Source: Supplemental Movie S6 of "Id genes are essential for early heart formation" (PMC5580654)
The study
The authors test what Id proteins, helix-loop-helix transcriptional regulators, do in early heart formation, using mouse and human embryonic stem cells, frog embryos and mouse embryos. In one part, human H9 embryonic stem cells stably overexpressing mouse Id1 are differentiated without added cytokines after day 5, and the resulting cells are tested at day 15 for functional properties of heart muscle.

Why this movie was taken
It belongs to the functional tests and is cited for the condition with isoproterenol, a β-adrenergic agonist (100 nM in the related figure). The single greyscale panel most likely shows the fluorescence of VF2.1 Cl, a voltage-sensitive dye that reports membrane potential. The movie has no caption of its own, so the dye and whether the drug is present throughout are inferred from the text. Recording is described as 100 frames per second; about half of the file's 1000 frames are distinct, so the real duration is unsure. No scale bar or clock is printed.

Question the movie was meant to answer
With isoproterenol, does the fluorescence or position of the cells change over time, and if so, how often and how regularly?

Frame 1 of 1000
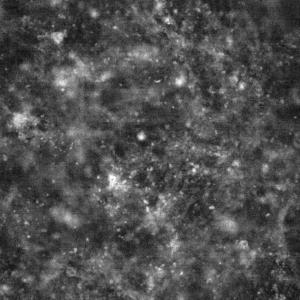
The cells form a crowded, probably multilayered sheet derived from Id1-overexpressing human embryonic stem cells, tested here for whether they behave as heart muscle. In cardiomyocytes generally, inward current depolarises the membrane, L-type channels admit calcium, the sarcoplasmic reticulum releases more, and the myofibrils shorten until potassium currents repolarise the cell. Gap junctions pass the depolarisation between neighbours, so a coupled sheet fires almost together.

If the dye is VF2.1 Cl, as inferred, it sits in the plasma membrane and brightens on depolarisation, so each action potential should appear as a brief, shared brightening, possibly followed by tissue movement. Isoproterenol is there to test the β-adrenergic pathway: in heart cells, receptor activation raises cAMP, which speeds pacemaking directly through HCN channels and, through PKA, boosts calcium cycling and hastens relaxation. A faster beat would need a drug-free recording for comparison.

For now the sheet's electrical state is unknown, because a single frame gives no resting baseline. Cells fill nearly the whole field without clear borders, hazy bright patches suggest cells above or below the focal plane, and compact bright spots are probably rounded cells or concentrated dye. No striations are resolved, so cardiac identity must be judged from what follows.

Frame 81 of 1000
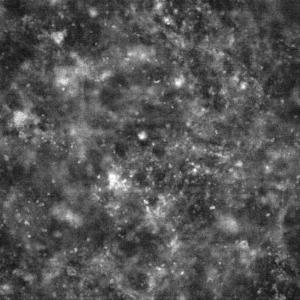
The sheet fires and twitches as a coupled unit, the first evidence here that these cells behave as heart muscle, and each firing crosses it as a wave. From about frame 69 brightening enters on the side holding a bright lateral cluster, and it reaches the opposite corner about six frames later. By frame 81 the first-firing side is dim while the far corner still glows. If the dye reports voltage, this is a propagating action potential, probably passed through gap junctions from a pacemaker outside the view.

Movement accompanies it. Cells are first pulled back toward the side that fired first, as expected if early-firing muscle shortens against neighbours not yet contracting. By frame 81 central cells have swung past rest the other way, while those above them still lag. These regional differences fit local contraction and recoil better than stage drift, and displacement outlasting the glow fits relaxation lagging repolarisation.

An earlier flash rose about frame 13, some 57 frames before this one: 0.57 s at 100 frames per second, or about half that if frames are duplicated. Isoproterenol's contribution cannot be judged without a drug-free comparison.

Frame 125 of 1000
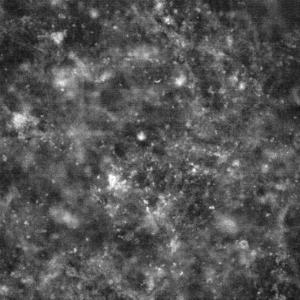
The sheet finishes relaxing, rests, and by frame 125 is being re-excited at one corner. Most of the mechanical return happens between frames 81 and 88: cells on the two sides of the field slip back by different amounts, and the last glow, on the side that fired last, fades. If the dye reports voltage, this is the tail of repolarisation.

In cardiomyocytes generally, SERCA and the sodium-calcium exchanger clear calcium so that myofibrils let go, and β-adrenergic signalling speeds this by relieving phospholamban's brake on SERCA. The brisk settling is compatible with that, but does not show a drug effect.

During the pause the cells hold still, yet their average brightness climbs slowly, by about a twentieth of the flash height. That could be slow diastolic depolarisation, as in pacemaker cells, or recovery from a small undershoot; dye behaviour could also contribute. At frame 125 the corner that fired first last time has already brightened, while the rest of the sheet is dim and still. A third wave is therefore entering from the same side, on time for a rhythm of about 56 frames.

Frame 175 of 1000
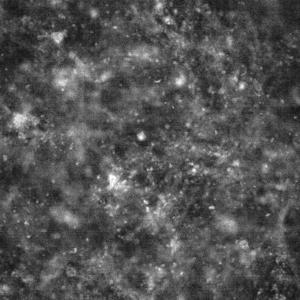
The sheet fires again and repeats the same twitch, so the beat seen earlier was one of a series. The wave that has just entered at frame 125 sweeps across the field by about frame 131, in the same direction as before, and central cells are again pulled toward the side that fired first. By frame 141 the glow is gone and they have swung past rest the other way. They are nearly back by frame 150 and stay quiet through frame 175.

The repeated route and path suggest that the same pacemaker site, or at least the same entry side, excites the sheet each time, and that the same cells shorten against the same attachments. Motion outlasting the brightening again fits contraction trailing the voltage change, if the dye reports voltage.

This beat comes 56 frames after the last, and the interval before that was 57. That supports a steady spontaneous rhythm, though two intervals cannot establish regularity or isoproterenol's share in it. The next beat would be due near frame 183.

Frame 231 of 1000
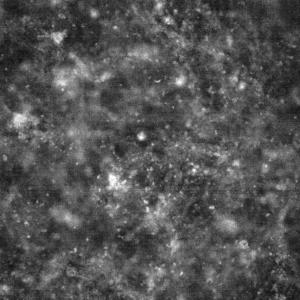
The sheet fires a further beat with the same mechanics, so the spontaneous rhythm is holding. The wave enters on the usual side at frame 181, has covered about two thirds of the field by frame 183 and reaches the far corner by 187. Central cells are pulled along the same path as at frames 73 and 129. By frame 194 most of the glow is gone and they sit past rest on the other side. They are back by frame 203, apart from a small remainder on the side that fired last, and stay quiet through frame 231.

This beat comes 56 frames after the last, almost exactly as predicted. From the first flash the average is about 56 frames, or roughly 106 beats per minute at 100 frames per second, and about double that if half the frames are duplicates.

One wave and one twitch per cycle, always from the same side and with no extra or partial beats, suggest a dominant pacemaker outside the view reliably capturing its coupled neighbours. Isoproterenol probably favours a fast rate, but this recording alone cannot show it.

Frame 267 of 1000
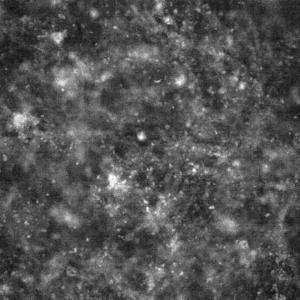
The sheet completes a further beat along the same path, and close sampling shows the order of events. The cells are still quiet at frame 237. The wave enters at frame 241, and by 243 it has passed the central cells, which are already pulled, while the far corner is still dark. At frame 249 much of the glow remains as they swing back. By frame 255 it has nearly gone and they overshoot rest, and by frame 261 most have settled, with the side that fired last still finishing.

If the dye reports voltage, depolarisation is abrupt and repolarisation slower, as in cardiomyocytes generally, where calcium current sustains the action potential before potassium currents end it. The field signal is above half height for about 7 frames, and all of it fits within 18, or 0.18 s at 100 frames per second. That is brief for stem-cell-derived heart muscle, although fast pacing or isoproterenol could shorten it, and motion may distort its shape.

This beat follows the last by about 60 frames, slightly longer than the intervals of 56 to 57 before it. The average is now about 57 frames, consistent with a steady pacemaker with small beat-to-beat variation.

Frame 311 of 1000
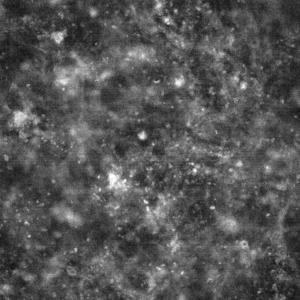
The sheet rests and then fires on schedule, so the rhythm now holds over five intervals. From frame 267 to the next beat the cells stay still, but their average brightness creeps up by about 6% of the flash height. Slow diastolic depolarisation would look like this; so would recovery from a small undershoot, so pacemaking in these cells is not proven. The wave enters at frame 299 and has almost crossed by 303. By frame 311 most of the glow has gone, lingering on the side that fired last. If the dye reports voltage, repolarisation is well advanced while the muscle is still moving.

This beat comes about 58 frames after the last, within the range of the earlier intervals.

At frame 311 the central cells have swung past rest, while cells above them are still returning and those on the late-firing side are displaced outward. The sheet is strained unevenly, partly because excitation reaches its regions in sequence and so contraction and relaxation are staggered. Uneven distribution of contractile cells and attachments probably adds to this. Isoproterenol's contribution remains untested here.

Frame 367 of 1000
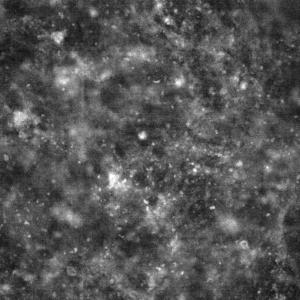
The sheet relaxes, rests and fires once more, giving a sixth interval close to the others. By frame 320 the central cells are back from their swing past rest, and they stay still through frame 348 while brightness drifts up very slightly. The wave then enters on the usual side at frame 355, has passed the central cells by 357 and has nearly crossed by 359, when they are pulled furthest along the familiar path. By frame 367 most of the glow has gone, except on the late-firing side, and they sit past rest again, almost exactly as at frame 311.

The beats are 56 frames apart, and the average from the first flash is about 57. At least half of this cycle is mechanically quiet, so the cells fully relax before the next beat. In heart muscle generally, such a pause lets channels recover and the sarcoplasmic reticulum refill. The similar flash heights and end positions give no hint of alternating strong and weak beats. This steadiness fits one dominant pacemaker, but does not reveal isoproterenol's share in the rate.

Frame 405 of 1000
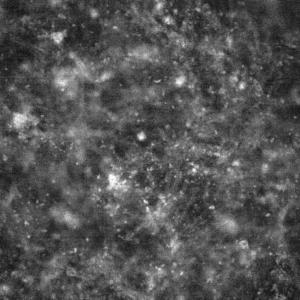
The sheet finishes this beat and returns to rest, with relaxation unevenly timed across the tissue. At frame 373 cells on the side displaced outward during the twitch are still well away from rest, while the rounded central cell has mostly returned and the lateral cluster on the first-firing side is back. The outer cells make most of their return by frame 380, and the field then stays still through frame 405.

The last glow fades by about frame 371, so if the dye reports voltage, repolarisation is essentially complete before the outer cells let go. That strengthens the case for mechanical relaxation trailing the electrical signal. The outer cells also lie on the side the wave reached last, a few frames after the first, so later excitation probably explains much of their delay. Slower calcium removal there, or passive cells being drawn back by their attachments, could add to it.

No early or extra beat interrupts the pause. At the established 56–57-frame spacing, the next wave is due around frame 413, so this quiet fits the rhythm without adding another interval.

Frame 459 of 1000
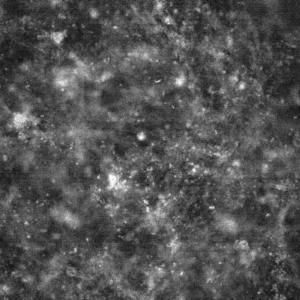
The sheet fires once more, but this beat arrives late and along a changed route. The cells are still dim and at rest at frame 414. The wave enters about frame 417 and crosses by 421, now travelling more directly across from the lateral-cluster side instead of obliquely from the corner. Central cells are pulled toward the early side as before, but their path is turned by several degrees to match. By frame 432 the glow has gone and they sit past rest on the other side. They have settled by frame 441 and stay quiet through frame 459.

The interval is 61 to 62 frames, the longest so far, and lifts the average to about 58. Lateness and a turned wave together suggest that a slightly different pacemaker site, probably outside the view, took over for this beat, or that the usual site's impulse took another path into the field. Simple slowing of one pacemaker would not turn the wave. One such beat does not show a fading isoproterenol response. Flash height and spread are undiminished, so coupling is preserved.

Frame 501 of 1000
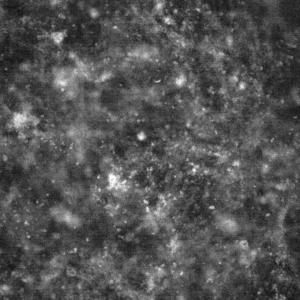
The sheet rests and fires again after a still rather long interval, and the wave again takes the newer route. Cells stay dim and still through frame 473. By frame 477 brightening has covered the lateral-cluster side, and by 481 it has nearly crossed, travelling more directly across than in the beats before the late one. The central cells are pulled along the same turned path as in the previous beat. Most of the glow is gone by frame 487, and by frame 501 the tissue has settled.

The return is uneven even among close neighbours. At frame 487 the bright rounded cell near the centre has passed rest, while cells above it are still partly pulled; at frame 494 these sit past rest too. The cells above fire slightly later, which probably explains part of the lag, with differences in force or attachment explaining the rest. Conduction itself has not failed, since the wave reaches all regions.

The interval is about 59 frames and the average near 58. The changed route lasting a second beat fits a temporary shift in the leading pacemaker, still without showing isoproterenol's share.

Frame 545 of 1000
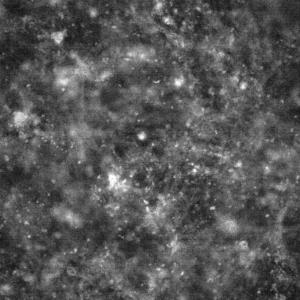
The sheet rests and fires a third time by the newer route, at nearly the same slightly long interval. Cells stay dim and still through frame 533. The wave enters on the lateral-cluster side at 535 and has nearly crossed by 539, with the central cells pulled along the turned path. By frame 545 most of the glow has gone; if the dye reports voltage, repolarisation is well advanced.

Recoil is uneven in the same way as in the last beat. At frame 545 the bright rounded cell near the centre is about back, while cells above it are still pulled and those on the late-firing side sit outward. That recurrence suggests a stable arrangement of contractile cells and attachments.

This beat follows the last by about 58 frames. The late beat at 418 was therefore not an isolated fluctuation: it began a run of three beats sharing a turned wave and intervals of 58 to 62 frames. A temporary shift to a slightly slower pacemaker site fits both features, although the site itself is not visible. Whether isoproterenol influences such shifts remains untested here.

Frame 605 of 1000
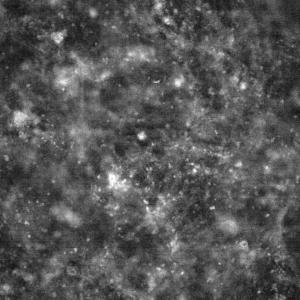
The sheet finishes relaxing, rests and fires again about 60 frames after the last beat, and the wave returns to its original oblique route. Cells settle by frame 555 and stay still through 585. At 595 only the lateral-cluster side has brightened; by 599 the whole field has. At 605 about a quarter of the glow remains, mainly on the side that fired last. If the dye reports voltage, the two sides are then at different stages of repolarisation. Nine intervals from frame 70 average about 58 frames.

The twitch starts as staggered as the wave. At frame 595 the lateral cluster is already well pulled and the hazy cluster less so, while cells further across, not yet reached, have barely moved. By 605 the hazy cluster and lateral cluster have swung past rest, while the bright cell above the centre is still pulled. Sequential shortening explains these differences without needing layers to slide past each other, though that cannot be excluded.

The three preceding beats with a turned wave thus form a temporary episode, probably of shifted pacemaking. Isoproterenol's share remains untested here.

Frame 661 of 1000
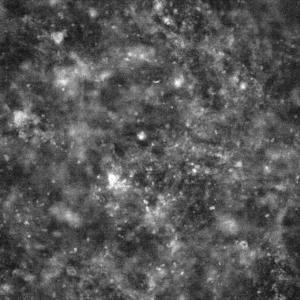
The sheet rests and then fires its next beat slightly early, with the wave on its usual oblique route. Cells stay almost motionless from frame 614 through 642. At frame 651 only the first-firing corner is bright; by 653 most of the field is, and by 655 the front has nearly crossed. The field has mostly dimmed by 661. This beat comes about 56 frames after the last, and the ten intervals since frame 70 average about 58.

The pull follows the front. At frame 651 the lateral cluster has begun to move while the rounded central cell and the bright cell above it are close to rest. By 653 the cluster and the central cell are shifted by similar amounts toward the first-firing side, so contractile cells near or beyond that edge of the view probably supply much of the force. By 661 the rounded cell is at rest, but the lateral cluster has swung past it and the bright cell above the centre is still pulled.

If the dye reports voltage, depolarisation and the start of shortening overlap locally, as expected of excitation–contraction coupling. The steady rate still does not isolate isoproterenol's effect.

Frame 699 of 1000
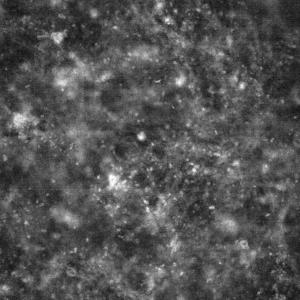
The sheet finishes relaxing from the beat at 652 and then rests, with the mechanical recoil again outlasting the electrical signal. The last faint glow at frame 661, mainly on the late-firing side, is gone by 667; if the dye reports voltage, repolarisation is then complete or nearly so. Cells are still moving, however. The bright cell above the centre goes from short of its resting place to beyond it, while cells on the late-firing side stay displaced outward, one of them slightly further. Both groups are back by 674 and hold almost still through 699.

The outward swing could be stored elastic strain being released as the myofibrils let go. Late shortening could contribute too: regions reached last by the wave may still be contracting while those excited first have relaxed, pulling them across.

Motionless cells from 674 to 699 show no extra beat. At the usual spacing of about 58 frames, the next is due near 710, so this pause fits the rhythm but adds no new interval.

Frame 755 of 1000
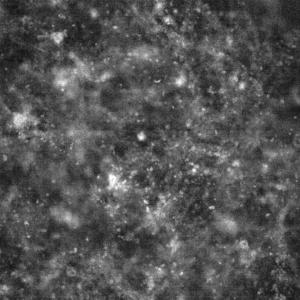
The sheet fires and relaxes fully, so the same pacemaker still appears to capture the whole layer. The wave enters at frame 705, has passed the central cells by 707 and has nearly crossed by 709. The rounded central cell, its bright neighbours and the lateral cluster are all pulled toward the first-firing side, the cluster starting first. By 718 the glow is nearly gone and the rounded cell and the hazy cluster sit past rest. By 736 they have settled, and they stay quiet through 755.

The interval is about 54 frames, the shortest so far, and the eleven intervals since frame 70 average about 58. The route of the wave is unchanged, so the earlier arrival probably reflects quicker firing at the usual site.

Frame 699, late in the previous pause, and frame 755 show the cells in almost the same positions and at nearly the same resting brightness. The myofibrils therefore seem to let go completely, with no visible build-up of resting tension or loss of attachment from one beat to the next. That fits efficient calcium removal, which isoproterenol could aid, though calcium is not measured here.

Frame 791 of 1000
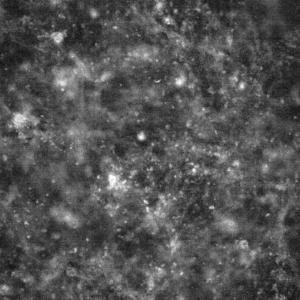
The sheet fires another normal beat, earlier than usual, with a time course like the one at frames 237–261, nine beats before. Cells still at rest at frame 755 are reached by the wave from 757, and by 761 all but the far corner is bright, with the rounded central cell pulled toward the first-firing side. By 767 the glow is fading and that cell is almost back, but cells above it remain partly pulled. By 773 the field is dim and both groups sit past rest; by 779 most are still.

If the dye reports voltage, the action potential and its coupling to shortening have kept much the same timing, with no visible prolongation or after-beat. In heart cells generally, calcium overload under strong β-adrenergic drive can trigger extra beats, and none appears here.

This interval is only 52 to 53 frames, and the one before it was 54, against an average near 57 over the nine beats. The pacemaker has therefore quickened slightly while the wave keeps its route. Small changes in pacemaker current, calcium cycling or temperature could do this; isoproterenol's effect on the rate remains untested.

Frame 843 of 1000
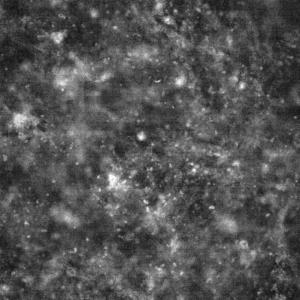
The sheet rests and fires again after another short interval, so the slight quickening persists. Cells stay still through frame 808. By 815 the wave has nearly crossed, at 817 the field is bright but already fading on the side that fired first, and by 827 it is dim. This beat comes about 54 frames after the last, the third in a row below 55; the thirteen intervals since frame 70 still average about 57.

The twitch again strains the tissue unevenly. At frame 817 the bright cell above the centre and the elongated bright cell beside the dark, cell-poor-looking patch are pulled furthest toward the first-firing side. The rounded central cell and the small crescent-shaped body are pulled somewhat less, and the lateral cluster is already recoiling. All move together with their surroundings, so none of them looks detached. By 826 the rounded cell has swung past rest and the bright cell above it is just following. Both are settled from 834 through 843.

If the dye reports voltage, recoil again outlasts most of the electrical signal. Isoproterenol's share in the rate remains untested here.

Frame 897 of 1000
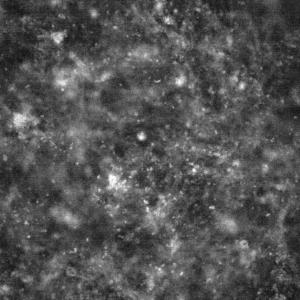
The sheet fires another coupled beat after a normal rest, so its rhythm holds over a fourteenth interval since frame 70. Cells stay still through frame 861. The wave has passed the central cells by 869 and has nearly crossed by 871. The field has mostly dimmed by 879, when the rounded central cell sits past rest. By 888 it has settled, and the sheet is quiet through 897.

At frame 869 the lateral cluster, the hazy cluster and the rounded cell all shift toward the side that fired first, while cells not yet reached have moved less. Some of the pull therefore probably comes from contractile cells beyond the view, where the wave arrives earlier still.

This beat follows the last by about 56 frames, so the run of shorter intervals has eased. The five intervals since 596 average between 54 and 55 frames, against about 58 for the nine before. The pacemaker has thus quickened slightly, which may partly reflect the end of the slower beats with a turned wave. Neither change identifies isoproterenol as the cause.

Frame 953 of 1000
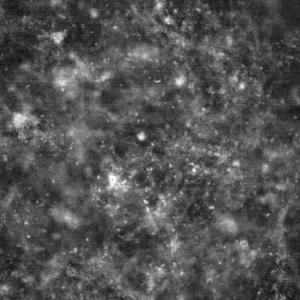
The sheet fires another coupled beat and relaxes, so its pacemaker still captures the whole layer. Cells stay still through frame 916. At 923 only the first-firing corner is bright; by 925 the wave has covered about two thirds of the field, and by 929 it has crossed. The field has mostly dimmed by 934. This beat comes about 56 frames after the last, and the fifteen intervals since frame 70 average about 57.

At frame 925 the rounded central cell, the hazy cluster and the lateral cluster are all shifted by similar amounts toward the first-firing side, while the bright cell above the centre has moved about half as far because the front has only just reached it. That again points to a pull from contractile cells toward or beyond that edge. By 934 the rounded cell is passing through rest and the lateral cluster has swung past it, but the bright cell above is still pulled, so recoil strains the tissue locally. All are settled from 944 through 953, apart from a trace on the side that fired last.

The six intervals since 596 average 55 frames, so the slight quickening persists on average, with isoproterenol's share untested.

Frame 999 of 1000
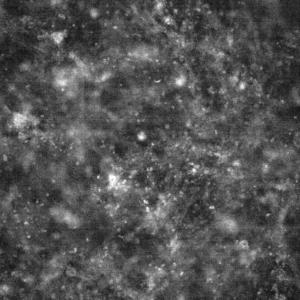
The sheet fires its last recorded beat by the same wave and relaxes. Cells are dim and still at frame 975. At 977 only the corner that always fires first, during these oblique waves, has brightened; the rounded central cell and the bright cell above it are dim and still because the front has not reached them. By 983 the whole field is bright and both cells are clearly pulled. By 991 the glow has gone and both sit past rest. They have settled by 999.

Within each region, pull begins within about a frame of the local brightening, slightly later toward the far side. Any excitation–contraction delay is therefore close to the limit of this sampling, and passive tugging from earlier-firing neighbours could hide it. A step in brightness advancing through cells that are still at rest nevertheless argues against movement as its main cause.

The seventeen flashes since frame 70 average about 57 frames apart: roughly 106 per minute at 100 frames per second, or about double if frames are duplicated. The recording thus supports regular, coupled, muscle-like beating with no extra beats. Isoproterenol's effect needs the drug-free comparison.

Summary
The sheet, derived from Id1-overexpressing human stem cells, fires spontaneously and rhythmically, and each firing is a wave followed by a twitch. If the dye is VF2.1 Cl, each brightening is an action potential that crosses the field in about five to six frames, probably through gap junctions, from a pacemaker outside the view. In cardiomyocytes generally, depolarisation admits calcium, the sarcoplasmic reticulum releases more, and the myofibrils shorten.

There are 18 flashes, from frame 13 to frame 978 at half-rise. Cells are first pulled toward the side that fires first, swing past rest the other way as the glow fades, and settle within about 25 frames. Locally, pull starts within about a frame of brightening, so any excitation–contraction delay is barely resolved.

Between beats the cells return to the same positions, with no build-up of tension. Their brightness climbs by about 5% of the flash height before each beat, which could be slow diastolic depolarisation or recovery from an undershoot. Extra or missed beats are absent.

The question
Yes: both fluorescence and position change, once per beat. The 18 beats average 56.7 frames apart, ranging from about 52 to 62: roughly 106 per minute at 100 frames per second, or about double if only half the frames count as recorded time. The rhythm is regular but not perfectly constant.

The movie answers this clearly in frames, and only partly in real time. Alone it cannot show what isoproterenol did, and the drug's presence and the dye are inferred. The uncaptioned companion Movie S5, which looks like the same kind of recording of another field, beats every 75 file frames with flashes about 10 frames wide at half height, against 57 and 7.5 here. If S5 is the drug-free counterpart and shares the time base, the difference has the direction expected of isoproterenol; in human stem-cell-derived pacemaker cells the drug speeds beating and steepens diastolic depolarisation [PMC8245366]. Shared beating supports heart-muscle function without identifying the cell type.

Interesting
1. The wave turned temporarily. In the three beats at 418, 477 and 536 it crossed the field in a different direction from all others, the pull turned with it, and these beats came at intervals of 58 to 62 frames. It then returned to its usual route, and later intervals averaged about 55. A temporary shift of the leading pacemaker site is likely; altered conduction outside the view is the alternative. Sure of the turn, moderately sure of the cause; test with a wider field, with and without isoproterenol and an HCN blocker.

2. Neighbouring regions brighten unequally. One stretch flashes strongly, while an adjacent bright band and a dark patch change little. Non-excitable cells, internalised dye, focus or movement could explain this. Sure of the pattern, unsure of the cause; test by blocking contraction, mapping the signal, then staining for troponin and connexin 43.

3. Each flash lasts about 7.5 frames at half height: 75 ms at 100 frames per second, or 37 ms if half the frames are duplicates. Among 780 human stem-cell-derived cardiomyocytes, action potentials at half repolarisation lasted 65 ms at the shortest and 185 ms at the median [PMC9800870]. The shorter reading falls outside that range, so a slower true time base seems likelier, with low confidence; drug-shortened or atrial-like action potentials are alternatives. Test by patch clamp and with the original timestamps.

